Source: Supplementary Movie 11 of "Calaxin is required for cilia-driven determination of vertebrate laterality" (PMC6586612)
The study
Calaxin, encoded by Efcab1, is a calcium-binding protein associated with the outer dynein arms that drive cilia and flagella. The authors knocked out the gene in mice and zebrafish and examined how several kinds of cilia and sperm flagella form and move.

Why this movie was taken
It belongs to a pair (Movies 11 and 12) on ependymal cilia, which line the brain ventricles, and the fluid flow they drive. The file has no descriptive caption; from the order of the movies this is probably the control (Efcab1+/+ or Efcab1+/-) and Movie 12 the knockout, but this is not certain. Single grey panel, no fluorescent label, apparently phase contrast of a living slice of lateral ventricle wall from an adult mouse. The methods give 150 µm slices, a 60x objective and 200 frames per second for ciliary waveforms; playback speed is not stated. 1 µm beads were used in the flow assays; whether the particles here are those beads is not stated. No clock; the scale bar has no printed length.

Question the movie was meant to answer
How do ependymal cilia move, and what happens in the fluid next to them?

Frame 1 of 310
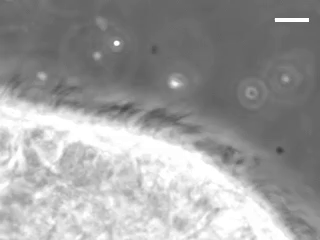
The ependyma is a single layer of multiciliated cells lining the brain ventricle, and here the cut edge of the lateral ventricle wall borders open fluid, with tufts of motile cilia projecting from its surface. In such cilia, dynein motors slide the nine outer microtubule doublets past one another, and the axoneme turns that sliding into bending. The outer arms mainly supply power and beat frequency, and calaxin is associated with them as a calcium-binding protein. Basal bodies oriented alike within and between cells let a fast effective stroke and a bent recovery stroke add up to directional flow of cerebrospinal fluid. The experiment asks how well this holds with or without calaxin; this slice is probably the control, though that is not certain.

At this instant the cilia are present in dense tufts, and many lean the same way along the wall, which suggests shared polarity. Some stand more obliquely while others lie nearly flat, as expected if they are caught at different beat phases, though a still cannot prove beating or tell effective from recovery stroke. Particles, beads or perhaps tissue debris, hang in the fluid just beyond the tips, several ringed because they lie out of focus. Their displacement will report any flow the cilia generate.

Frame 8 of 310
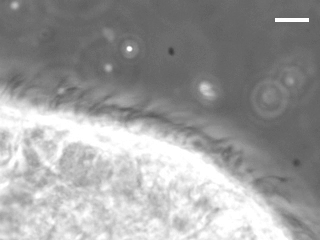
The ependymal cilia are now seen to be beating, and the fluid beside them moves along the wall in one direction, the way the tufts lean. The axonemes reshape within a few frames: dark bundles in the central tufts thin out and spread into lower, curved profiles, while a curved cilium becomes distinct further down the slope. Not every cilium sweeps, however: an arched bundle toward the upstream end keeps nearly the same bend. The wall stays still, so the particles are not riding on slice drift.

Every particle I can follow moves downstream, and the large bright body just beyond the tips travels more than twice as far as the bright particle further out. That fits cilia dragging the nearest fluid hardest, although one more distant particle near the upstream end sinks toward the wall, and depth also affects speed. The large body resolves into two particles at different focus, one ringed and one sharp, and the ringed one slides past the other, so neighbouring layers of fluid move at different speeds. Net transport implies asymmetric strokes with shared polarity, but seven frame steps do not yet separate effective from recovery stroke or give a beat frequency.

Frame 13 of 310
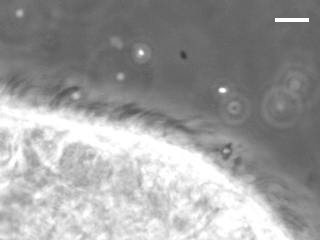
The cilia keep the fluid moving steadily past the ependyma: the particles I can follow in open fluid advance downstream with no visible reversal, even as the tufts reshape beneath them. This is expected where many cilia beat out of step, so their individual pulses average out. The tufts do differ in phase: in the middle of the wall, flattened cilia gather into steeper bundles, while further down the slope the distinct curved cilium fades. The gathering could be part of the recovery stroke, but five frame steps are too few to confirm it.

The two overlapping particles beyond the tips now separate. The one nearer the tips travels about one and a half times as far, consistent with shear beside the beating layer, although their different focus means that depth may contribute. Upstream, another particle moves downstream within the ciliary layer itself, beneath an arched bundle, so transport reaches between the cilia.

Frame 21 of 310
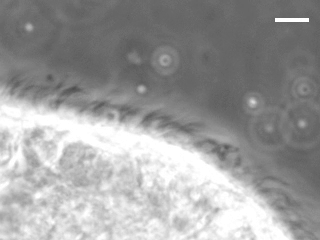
The cilia now show two kinds of transport: smooth flow in the open fluid, and jerky transport within their own layer. Beyond the tips, the followed particles keep drifting downstream without reversing. The particle beneath the upstream arched bundle barely advances until about frame 15, then sweeps out from under it within about four frames and reaches a point well downstream near the wall. One stroke from beating neighbours probably carried it, because the arched bundle itself hardly changes its bend.

Mid-wall, flattened cilia rise into a curved arch and then gather into forward-leaning bundles. Down the slope, distinct curved cilia return after fading, which could be a beat or a change of focus.

Shear is weak for the separated pair: the nearer particle travels only about a quarter farther than its partner. A dark particle near the upstream tips, however, creeps along, so distance from the tips is not the only factor. Another particle, lodged among the downstream cilia, only shifts slightly upstream, probably tethered and pulled by their beat. Several particles defocus, so flow also has a depth component.

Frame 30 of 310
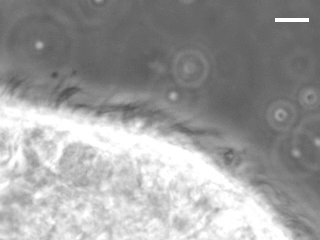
The ependymal cilia both draw fluid toward the wall and carry it along the surface. The bright upstream particle descends steeply toward the cilia, probably because fluid swept downstream must be replaced from above. Further along, particle paths turn with the curving wall, without reversals. The particle just beyond the tips dips, levels off and dips again, perhaps feeling individual strokes.

Mid-wall, the forward-leaning bundles spread and then settle into long, low profiles pointing downstream. This could be the end of the effective stroke, as dynein-driven sliding carries the cilia over, but an early recovery stroke can look similar. The upstream arched bundle barely changes posture throughout, so some cilia hold a bend while their neighbours sweep.

The near-tip particle outpaces those above it by about a third at most, a shallow gradient like that of the separated pair before it. The lodged particle shifts slightly downstream, far less than free ones; after its earlier upstream shift, this supports tethering.

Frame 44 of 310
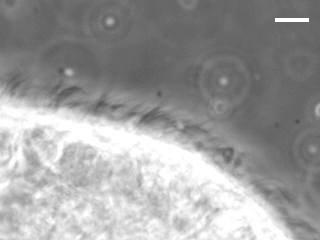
The ependymal cilia are now seen carrying a particle through their own layer in a single surge, which supports the jerky transport I could only infer before. The bright mid-wall particle near the cell surface starts slowly, speeds up as cilia arch over it, then slows farther downstream. A dark particle just beyond the tips, if it is the same one throughout, also lurches forward and then nearly stalls. Particles farther out keep drifting steadily, probably because viscous coupling averages the pulses of many cilia.

Mid-wall, the low profiles rise into arches and then forward-leaning bundles, the same order as before, so this looks like a repeating bend cycle. The surge occurs during this rise, so my reading of the low profiles as the end of the effective stroke stays uncertain: cilia at other depths could have pushed the particle.

Upstream, the bright particle keeps descending and overtakes the creeping dark one. The lodged particle still goes nowhere.

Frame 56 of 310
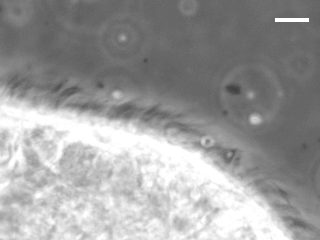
The beating cilia move a tethered particle back and forth, while a free one beside it gains ground. The lodged particle rocks upstream, swings downstream, then begins to return. During that downstream swing the particle in the ciliary layer, probably the same one as before, advances; it then stalls just short of the lodged one. Such shared timing suggests a local effective stroke pushing both, with little transport as the cilia recover.

Mid-wall, forward-leaning bundles flatten, arch and lean again, but neighbouring bundles overlap, so this need not be one tuft completing a cycle. Mid-wall profiles recur only about every 20 frames, roughly 10 Hz if every frame is a 200-per-second capture, though that rate is unconfirmed. The upstream arched bundle stays bent in place and only sways.

The dark particle I described as creeping now travels about four-fifths as far as its bright neighbour, so it was not stuck. Farther out, a slower particle moves more toward the wall than along it, supporting inflow from above.

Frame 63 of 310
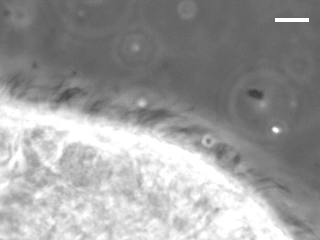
The cilia now rock the particle in their layer without moving it on, while the fluid beyond their tips keeps flowing downstream. The ringed particle I took to be free slides upstream and slightly away from the wall, then returns to where it began. It may be caught among the cilia, or trapped where their forward and backward pushes nearly cancel. The lodged particle also shifts upstream, but stays there as the ringed one turns back. The two are therefore not strictly in step, which weakens my earlier idea of one local stroke driving both; neighbouring cilia probably beat with a phase offset.

Upstream, the bright particle that had been descending steeply now skims the tips almost parallel to the wall, as inflow turned into along-wall flow would predict. It travels about 1.6 times as far as the ringed particle above, which still descends. Mid-wall bundles flatten into long, low profiles over this interval, about a third of their roughly 20-frame recurrence.

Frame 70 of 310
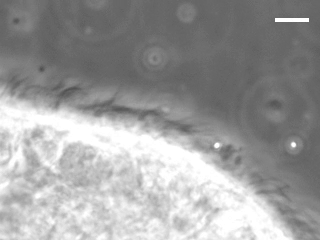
The cilia now push the particle in their layer downstream, then pull part of that gain back. It starts slowly, surges until it nearly meets the lodged particle, then slips back while edging toward the wall. Its ring sharpens into a bright spot, so it also moves in depth. This is more rocking than transport, and the lodged particle barely stirs.

Above the mid-wall tuft, the bright particle skimming the tips speeds up, then nearly stalls. The surge overlaps with leaning bundles lowering into long, downstream-pointing profiles. That timing fits an effective stroke better than the rise did earlier, though cilia at other depths could still be responsible.

The ringed particle farther out first descends, then levels off, again as expected if inflow turns into flow along the wall. It travels almost as far as the tip-skimming one, so the earlier 1.6-fold difference reflected a moment in the beat or differing depths, not stable shear. Down the slope, one arched profile becomes crossing cilia, probably at different beat phases.

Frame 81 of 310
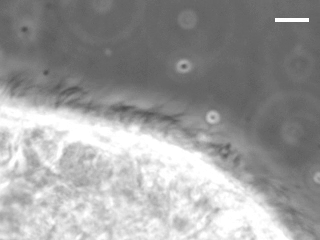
The cilia now carry a particle within their layer upstream, against the fluid streaming past their tips. The bright particle beside the lodged one slides upstream toward the wall, pauses, then lifts away from the wall, still heading upstream. Recovering cilia may push or drag it back, or it may be caught in a small recirculation beneath the tips. Meanwhile the lodged particle swings slightly downstream and then back past its start, at first opposite to its neighbour, further evidence that local pushes are out of step.

Beyond the tips, the tip-skimming particle advances unevenly, never reversing, then turns toward the wall as it leaves the mid-wall tuft. The ringed one above it descends, sharpens and roughly doubles its speed, probably entering faster flow nearer the cilia. Upstream, several particles still sink toward the wall, supporting inflow. Mid-wall cilia pass from long, low profiles to shorter leaning bundles in these eleven frame steps, about half of their roughly 20-frame recurrence.

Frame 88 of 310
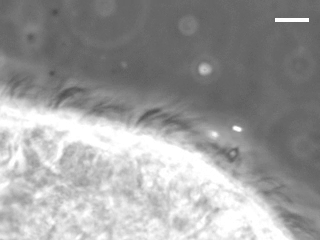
The cilia now complete a back-and-forth cycle on the particle in their layer: it creeps upstream, then surges downstream in about two frames, farther than it had slipped. It blurs at the turn, so its identity is probable rather than certain. This slow return and fast advance fit recovery and effective strokes acting in turn, and weaken my suggestion of a small steady recirculation beneath the tips.

The tip-skimming particle slows and then speeds up during that same surge, so this pulse probably reaches just past the tips. The particle farther out shows no such surge, as expected where many pulses blend. The lodged particle swings downstream throughout, at first opposite to its neighbour, so the local pushes remain out of step.

Mid-wall cilia again rise from low profiles into arches and forward-leaning bundles, supporting a repeating bend cycle. The surge comes as those bundles stretch downstream. Upstream, small particles still sink toward the wall, feeding the flow.

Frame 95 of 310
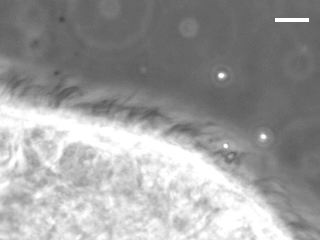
The cilia keep driving the layer particle downstream after its surge, without the expected pull back. It advances quickly at first, nearly pauses, then moves on toward the lodged particle and slightly closer to the wall. Its pause may mark the gap between two pushes from neighbouring cilia, so slipping back does not follow every surge. The lodged particle swings a little downstream and then returns upstream while its neighbour still advances, again showing that local pushes are out of step.

The tip-skimming particle, smeared along its path at the start by fast motion, slows, picks up modestly, then slows again. Its fastest phase comes as mid-wall arches collapse into low profiles, which fits an effective stroke; new leaning bundles then gather, some further down the wall. The particle farther out first descends, then moves mainly along the wall, covering about two-thirds of that distance. Upstream, dark particles still sink, but one near the tips hardly moves, so inflow and transport remain uneven.

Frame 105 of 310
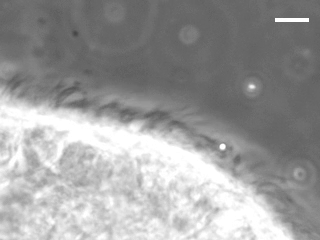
The cilia rock the layer particle again while open fluid keeps streaming past. The particle moves briefly toward the wall and slightly downstream, slides upstream and outward until about frame 103, then edges forward, ending near its start. The pull back missing from the last interval was therefore only delayed. The lodged particle becomes hard to separate from cilia and its bright neighbour, but the dark outline beneath the neighbour shifts upstream with it, so nearby pushes can also be in step.

Beyond the tips, the skimming particle accelerates during that backward slide and turns downslope. It travels about 1.6 times as far as the steadier outer particle, though its blurring shows that it also changes depth. Upstream, a dark particle that hardly moved near the tips gets swept off, while another sinks, continuing the inflow.

The upstream arched bundle keeps its bend in every frame and only sways, while cilia just downslope of it pass between leaning bundles and low profiles. It is probably stalled, stiff or held in place, so its posture cannot time the beat.

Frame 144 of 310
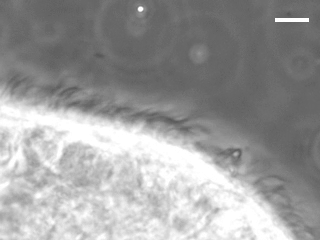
The cilia keep pumping the open fluid, but the layer particle stops being transported and is worked down between them. It edges downstream until about frame 111, then shifts mainly toward the wall, spreading from a bright spot into a ring and fading beside the cell surface. Its identity is probable, because it passes close to the lodged particle. Near the cilia bases the shafts sweep less far, so it may be trapped in poorly moving fluid, or stuck to cilia or wall.

The lodged particle sits downstream at frame 125, upstream at 131, then returns downstream by 144, again fitting a tether pulled by beating cilia. Those nineteen frames between downstream positions are close to the roughly 20-frame recurrence of the mid-wall tufts. Down the slope, an arch stands in nearly every frame from 111 to 144, sharpening, fading and shifting slightly, so cilia there mostly hold a bend and do not mark successive beats.

The tip-skimming particle exits, and the outer one follows the wall's curve downstream while defocusing. Upstream, dark particles and a new bright one still move toward the wall, so inflow continues.

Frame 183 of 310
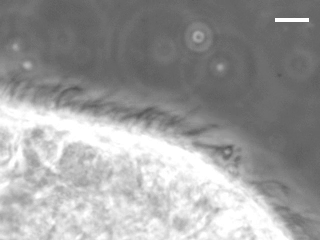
The ependymal cilia go on feeding the along-wall current from above, but particle speed again does not follow distance from the tips alone. The bright outer particle first descends, then turns more along the wall and speeds up slightly, travelling more than twice as far as the particle nearer the cilia. That slower one sharpens as it picks up speed, so it probably started outside the focal plane, where the flow was weaker. Upstream, two new bright particles sink toward the wall, and the lower levels off just beyond the tips, as expected if inflow turns into surface flow.

Within the ciliary layer, the lodged particle rocks repeatedly without net transport. A nearly straight cilium now appears to reach it, suggesting what the tether could be, though the two may only overlap. The other particle probably remains as a faint ring beside the cell surface, supporting trapping.

Leaning mid-wall bundles recur, so beating continues there, whereas the upstream arch stays bent in place.

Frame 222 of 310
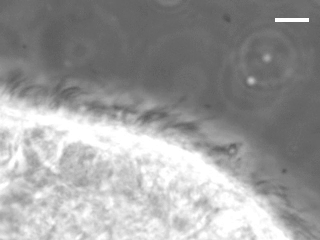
The ependymal cilia now draw inflowing particles right into their own layer and carry them along with a backward step on the way. My earlier reading of the lower upstream particle as levelling off beyond the tips was premature: it sinks among the cilia by frame 189, advances quickly to about 198 close to the cell surface, slides back upstream until 203, then surges out from under the arched bundle, if the specks seen between the shafts are the same one. Advance, return and renewed advance fit effective and recovery strokes acting in turn. The upper particle follows it down to the tips by 203 and skims over the arched bundle until about 209, then becomes hard to separate from the cilia.

In open fluid, the bright outer particle overtakes the sharper one nearer the wall, again covering about twice its distance. Both move smoothly, and their changing focus means depth could explain the difference. A dark particle still farther out moves little more than half as fast as the bright outer one, but no slower than the sharper one near the wall, so distance alone does not set speed.

The lodged particle stays tethered. The upstream arch keeps its bend.

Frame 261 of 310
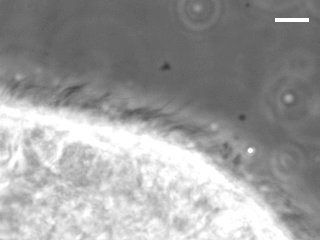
The ependymal cilia now deliver two particles, perhaps the inflowing pair drawn in upstream, out of the mid-wall tuft and along the tips. From frame 235 to 261, the one still sharply visible travels nearly three times as far as the round bright particle farther out, as expected where beating cilia drag fluid most directly. The trailing particle of the pair catches up in a surge between 241 and 248, probably from a local effective stroke, though both change focus and could be confused. At least one clears the lodged particle without being caught, so whatever holds that one acts very locally.

The lodged particle keeps rocking in place, and the second dark body just downslope of it, present since the early frames, stays too, perhaps more trapped material or a ciliary bundle.

Farther out, a dark particle sharpening into focus covers ground about as fast as the pair, which weakens my suggestion that the drive simply fades with distance; depth matters too. A ringed particle descending from above suggests that inflow continues.

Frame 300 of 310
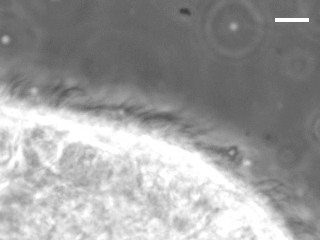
The ependymal cilia again handle particles at two speeds: those among the shafts creep, while those just beyond the tips stream past. The bright upstream particle sinks from the tips into the layer, and another near the mid-wall cell surface inches downstream. They go only about a third to a half as far as the ringed particle high above, as expected where recovery strokes undo much of each effective stroke. Past the lodged particle, the sharp bright one speeds up about fourfold before it defocuses downstream, probably entering faster fluid at another depth.

The lodged particle keeps rocking, downstream near frames 270, 287 and 300 and upstream near 278 and 293, a cycle of about 15 frames. That is shorter than the roughly 20-frame recurrence of the mid-wall tufts, so cilia along the wall probably do not share one frequency. Meanwhile a bright particle appears just upstream of it and slips past, so the obstruction remains local. The upstream arch stays bent in place.

Fresh particles, including a turning dark fragment, still descend from above, so inflow persists.

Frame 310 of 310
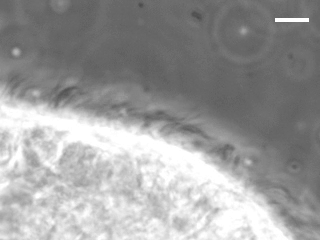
The ependymal cilia hold several particles almost still within their layer while the fluid just beyond the tips streams on. The upstream and mid-wall particles among the shafts barely move, and the bright one that slipped past the lodged particle now stalls beside it, so the obstruction may be wider than I thought. A dark particle just past the tips lurches downstream until about frame 305, nearly stalls, then edges on, the uneven motion expected from individual strokes. Farther out, the ringed particle and the turning dark fragment drift steadily, while the upstream bright particle descends, continuing the inflow.

Mid-wall, low profiles break up and leaning bundles gather further downslope, probably cilia at a different phase. The lodged particle shifts upstream by 305 and is still near there at 310. Overall, the cilia sustain directional flow despite locally reversing motion. Across the recording, ciliary profiles near tip height move mainly downstream, while those close to the cell surface move slightly more upstream, as expected if the effective stroke sweeps high and the recovery stroke returns low. This movie alone cannot show what calaxin contributes.

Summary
Ependymal cilia bend as axonemal dyneins slide their microtubule doublets, and many asymmetric, similarly oriented strokes together push fluid along the ventricle wall. The tufts lean one way from frame 1 and are visibly beating by frame 8. Mid-wall cilia pass repeatedly through low profiles, arches and forward-leaning bundles, recurring weakly but consistently about every 20 frames, and about every 16-18 frames further down the slope. If each frame were a 200-per-second capture, the movie would span about 1.5 seconds and the beat would be roughly 10-12 Hz, near the 10.7 Hz quoted for wild-type mouse ependyma at ambient temperature (PMC3555703); playback is unstated. Not all cilia sweep: an upstream arched bundle stays bent in place throughout, and the upstream end of the wall moves least. Beyond the tips, followed particles drift downstream without visible reversal to frame 310, and particles upstream keep sinking toward the wall, so along-wall flow is probably replenished from above. Within the ciliary layer, motion is pulsed: a particle surges by frame 44, slides upstream by frame 81, surges again by frame 88, then probably settles between the shafts by frame 144. A lodged particle rocks in place throughout, irregularly, mostly every 13-22 frames. Beating and flow show no obvious decline.

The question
The movie answers the question largely. It shows ependymal cilia beating with a shared lean and sustaining directional flow past their tips (frames 8-310). Effective and recovery strokes of single cilia are not cleanly separated, because cilia at several depths overlap, but together they show the expected asymmetry: mid-wall profiles near tip height move mainly downstream, about threefold more than upstream, while those near the cell surface move somewhat more upstream. Fluid transport differs by location: reversing or stepwise among the shafts (frames 56-105 and 183-222), steadier farther out. Changing focus prevents a reliable speed profile. The movie alone cannot show what calaxin contributes. In the paired Movie 12, which has a scale bar of the same drawn length, profiles in the clearest stretch recur only about every 35 frames and followed particles drift typically more than tenfold less per frame. That would fit a weaker beat without calaxin, and abnormal ependymal motility in the mutant is reported (PMC10139691), but here neither genotype is captioned and equal frame intervals are assumed.

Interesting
1. Particles within the ciliary layer reverse or stall while outer fluid advances (frames 63-105, 196-203, 300-310). The layer might retain material near the cell surface, where profiles move slightly more upstream. I am confident of the reversals, but adhesion could explain the stalling. Non-adhesive beads tracked in three dimensions would separate the two.

2. Particles repeatedly descend toward the upstream cilia (frames 30-95, 183-222, 300-310). Ciliary pumping may bring ventricular solutes to the ependyma. The descent is clear, but settling, chamber currents or the curved cut edge could contribute. Neutrally buoyant beads, reversible arrest of beating and intact-wall preparations would test this.

3. The beat is only locally coordinated. Cilia a short distance apart along the wall lose most of their shared phase, the lodged particle and its neighbour move sometimes oppositely (frames 81-95) and sometimes together (by frame 105), and the recurrence differs between mid-wall and downslope cilia. Neighbouring cells may therefore beat at slightly different rates and not in one fixed wave. I am only moderately sure, since cilia overlap in depth and the tether may distort the motion. High-speed imaging of sparsely labelled cilia, with phase measured between neighbouring cells, would test it.

